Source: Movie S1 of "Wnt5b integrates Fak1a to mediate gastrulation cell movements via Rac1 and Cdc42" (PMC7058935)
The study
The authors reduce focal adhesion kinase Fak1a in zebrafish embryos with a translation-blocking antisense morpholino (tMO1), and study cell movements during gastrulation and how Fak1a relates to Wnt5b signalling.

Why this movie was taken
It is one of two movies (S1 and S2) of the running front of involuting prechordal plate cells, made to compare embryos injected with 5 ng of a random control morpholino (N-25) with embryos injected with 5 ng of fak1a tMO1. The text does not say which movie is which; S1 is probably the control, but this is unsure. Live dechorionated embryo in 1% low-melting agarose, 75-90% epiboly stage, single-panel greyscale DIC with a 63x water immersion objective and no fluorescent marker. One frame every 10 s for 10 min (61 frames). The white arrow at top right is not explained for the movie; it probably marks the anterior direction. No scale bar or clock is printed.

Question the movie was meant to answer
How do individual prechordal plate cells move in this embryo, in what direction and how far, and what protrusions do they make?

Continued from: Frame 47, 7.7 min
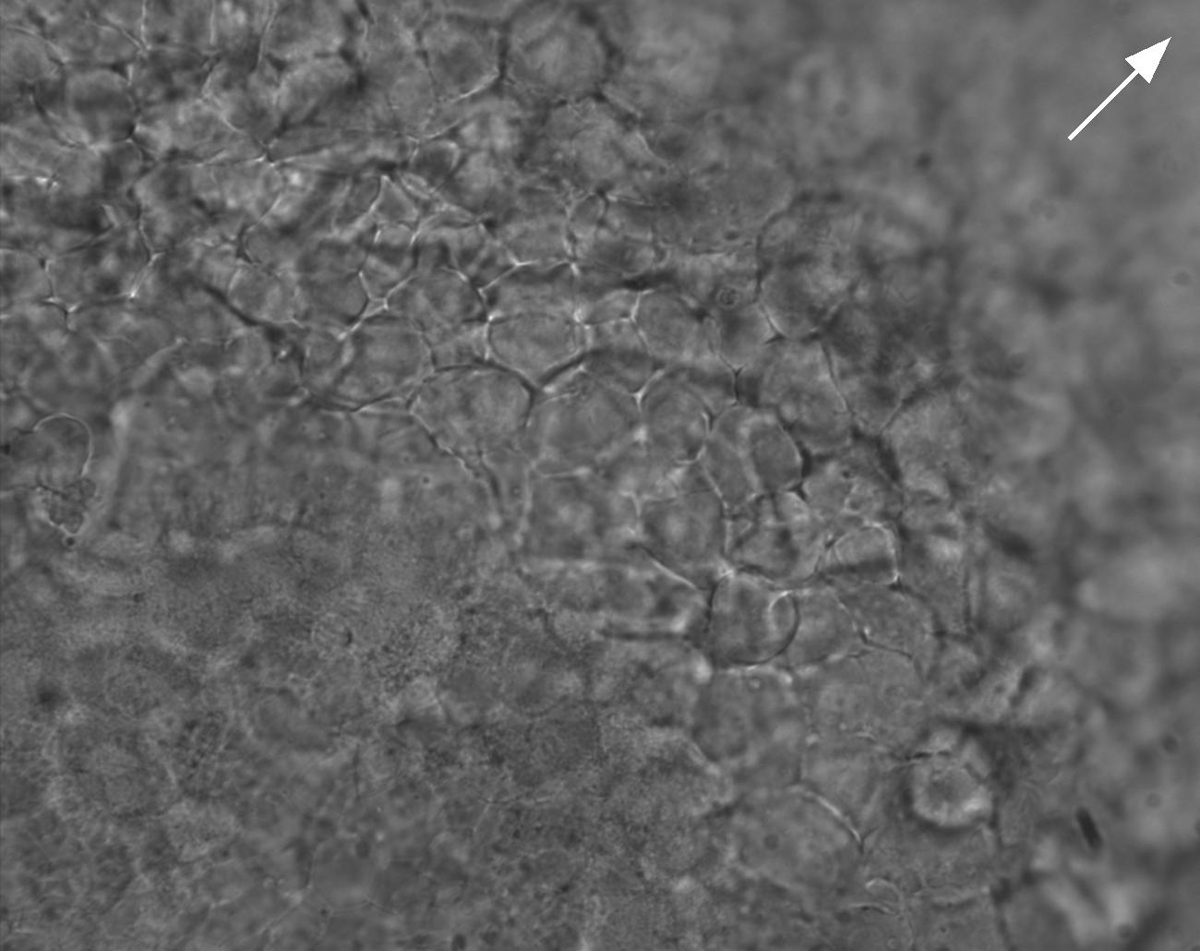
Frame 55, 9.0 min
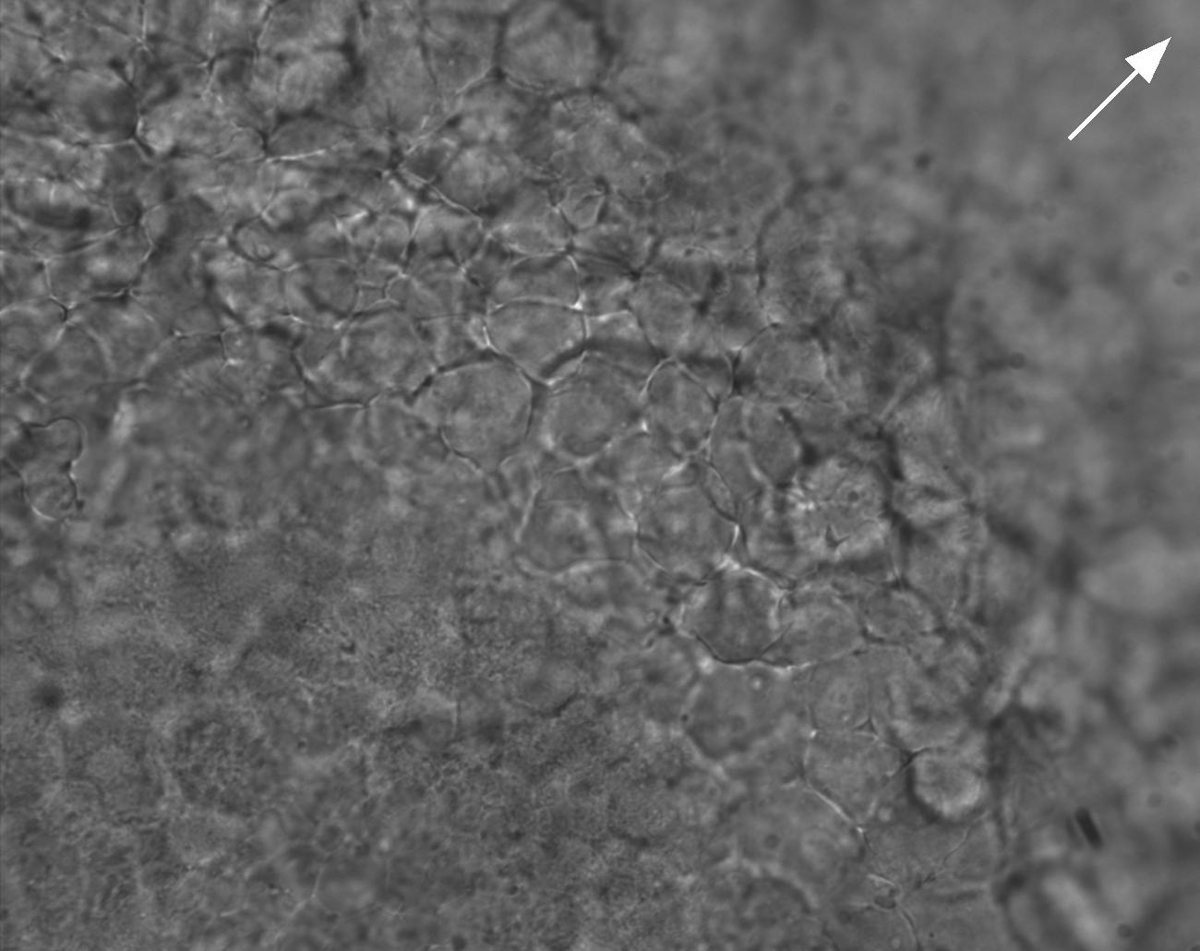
The prechordal plate cells keep changing shape near the front while the band drifts on, still less than a tenth of a cell diameter per interval. The domed margin of 7.7 min breaks up and fades by about 8.5 min, while a broad, granular cell surface with small rings and bright folds appears in its place. A retracting bleb followed by membrane ruffling could do this, but so could a cell sliding over or under it into focus. The dome produced no visible step forward.

The crescent and oval stay side by side with no furrow, so overlap or wedging remains likelier than division. Nearer the yolk, the once-round cell, now dark, widens along the yolk-facing side of its neighbours and comes to lie directly beneath the base of the old pair, with a small point on its yolk-facing side that may be a thin protrusion or a stretched contact. Set against the junction there, it has moved most of a cell diameter since the start, completing a change of neighbours.

In the isolated pair, a second contour lifts off the broad dome at about 8.0 min and a small, necked knob buds and disappears around 8.7 min, while the knobbly lower lobe smooths into a rounded one. New blebs forming on old ones would look like this.

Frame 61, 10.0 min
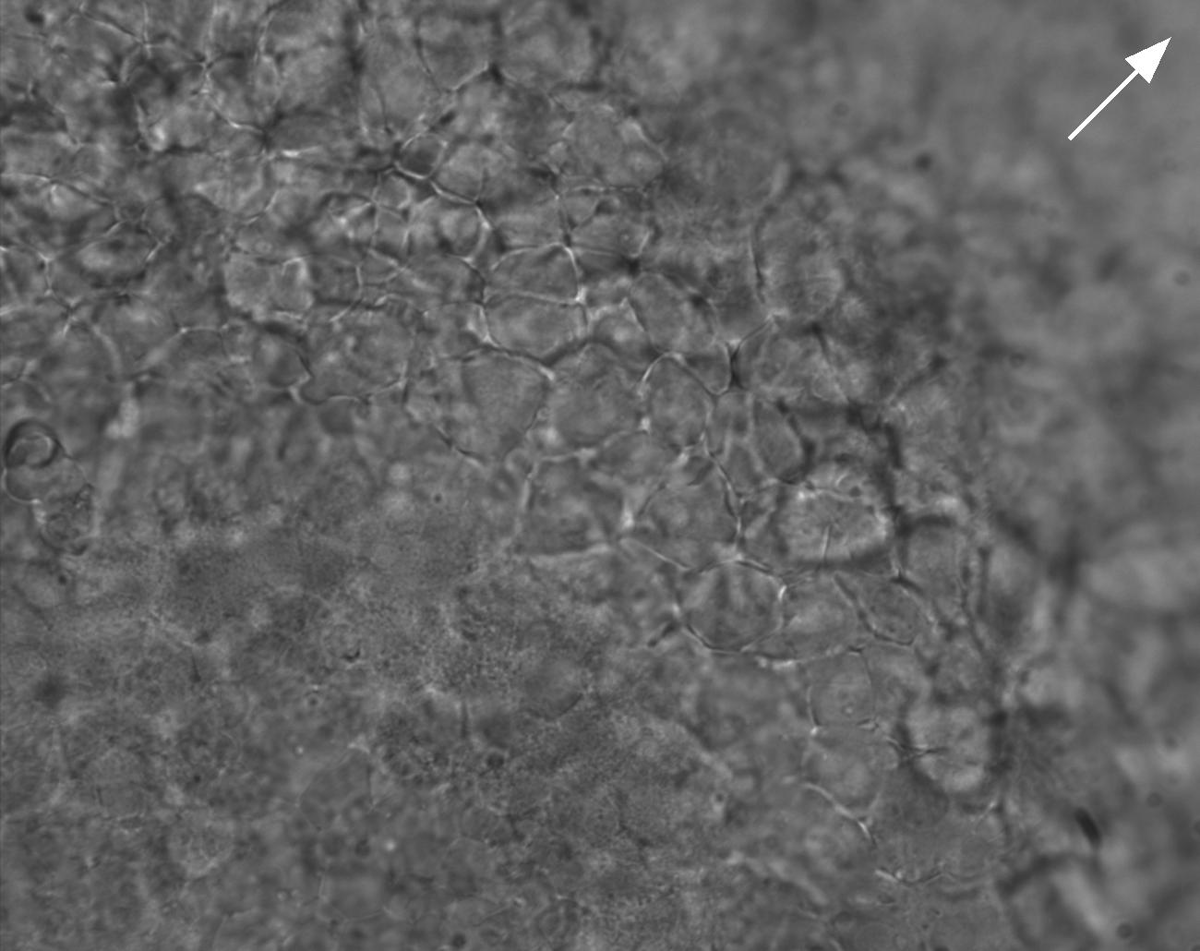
Two prechordal plate cells near the front reshape strongly while the band continues its slow drift. The broad granular cell draws its divided surface into one compact, rounder outline, with short creases remaining inside. Closer to the lateral margin, a smooth rounded cell visible since the start enlarges from about 9.5 min into a creased body, probably as its outline merges with a paler lobe on its arrow-facing side. Cortical contraction refilling or reabsorbing blebs could fold the membrane this way; the creases might also be short filopodia, or the cells may be rising into focus. Neither cell shows a division furrow.

In the isolated pair, a smooth lower body re-forms by about 9.5 min and a rounded lobe with an internal ring appears on the upper one. Its blebbing has gone on for the whole 10 min without carrying the cells away.

Across 10 min the band travels a little over half a cell diameter, with only about a third of a diameter of that along the arrow. The companion embryo's plate, filmed in the same way, advances about one and two-thirds diameters, almost straight along its arrow. That contrast weakens the control assignment for this embryo, although one embryo of each kind, an uncertain stage and possible embryo rotation keep it open.

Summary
The prechordal plate is a cohesive mesendoderm group that moves between epiblast and yolk cell. In other zebrafish work it combines cadherin contacts, cortical actomyosin and protrusions, and wild-type cells advance 2-3 micrometres per minute toward the animal pole (PMC6365057). Here the cells stayed joined for 10 min, continually changed shape and drifted slowly together at a steady pace, about a tenth of a cell diameter every 80 s. One cell near the yolk changed neighbours: round at first, it became a teardrop by 3.8 min, an oval by 5.0 min and blocky by 6.3 min, and slid most of a cell diameter past the junction beside it. Near the front, a dome present from 6.7 to about 8.3 min gave way to a compact, creased cell by 10.0 min. Two isolated cells beside the yolk surface blebbed throughout.

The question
The movie answers partly. The band moves a little over half a cell diameter in 10 min, obliquely: about a third of a diameter along the arrow and half a diameter across it. Cells near the front travel farthest, two-thirds to nearly one diameter. In the companion movie the plate moves about one and two-thirds diameters along its arrow with almost no sideways component, so its forward advance is roughly five times greater. The companion therefore looks more like normal migration, and this embryo may be the Fak1a-depleted one. The movies' identities are not stated, only one embryo is available for each, and stage or viewing position could differ, so the effect of Fak1a remains unproven. Blebs are clear only on the isolated pair, where rounded lobes swell and shrink within tens of seconds without moving the cells. One thin extension, nearly a cell diameter long, forms at 6.2 min, swings and is lost by 7.2 min without pulling its cell. No protrusion can be seen drawing the front forward.

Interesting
First, much of the band's motion resembles a slow turn of about three degrees, and distances between its cells change by only about one percent, within the scatter. Convergence is therefore not detectable here, and part of the sideways drift may be rotation of tissue or embryo. Nuclear tracking with notochord and yolk landmarks would separate these.

Second, the granular surface and a disc-like feature on it, perhaps a yolk syncytial nucleus, drift the opposite way across the arrow from the cells, over the whole 10 min. Cells and yolk surface are thus sliding past each other, which simple stage drift cannot explain. I am moderately confident, since the feature is faint. Labelling yolk nuclei and mesendoderm separately would measure this.

Third, the isolated pair blebs in no lasting direction. In migrating mesendoderm, tumbles show enhanced blebbing and runs show directed actin-rich protrusions (PMC5010735), and excess blebbing reduces directionality (PMC2994655). The pair may be poorly anchored cells, or dying ones. Blebs also appear at the companion's advancing front, so blebbing alone does not mark failure. Membrane and F-actin reporters with a cell-death marker would distinguish these possibilities.

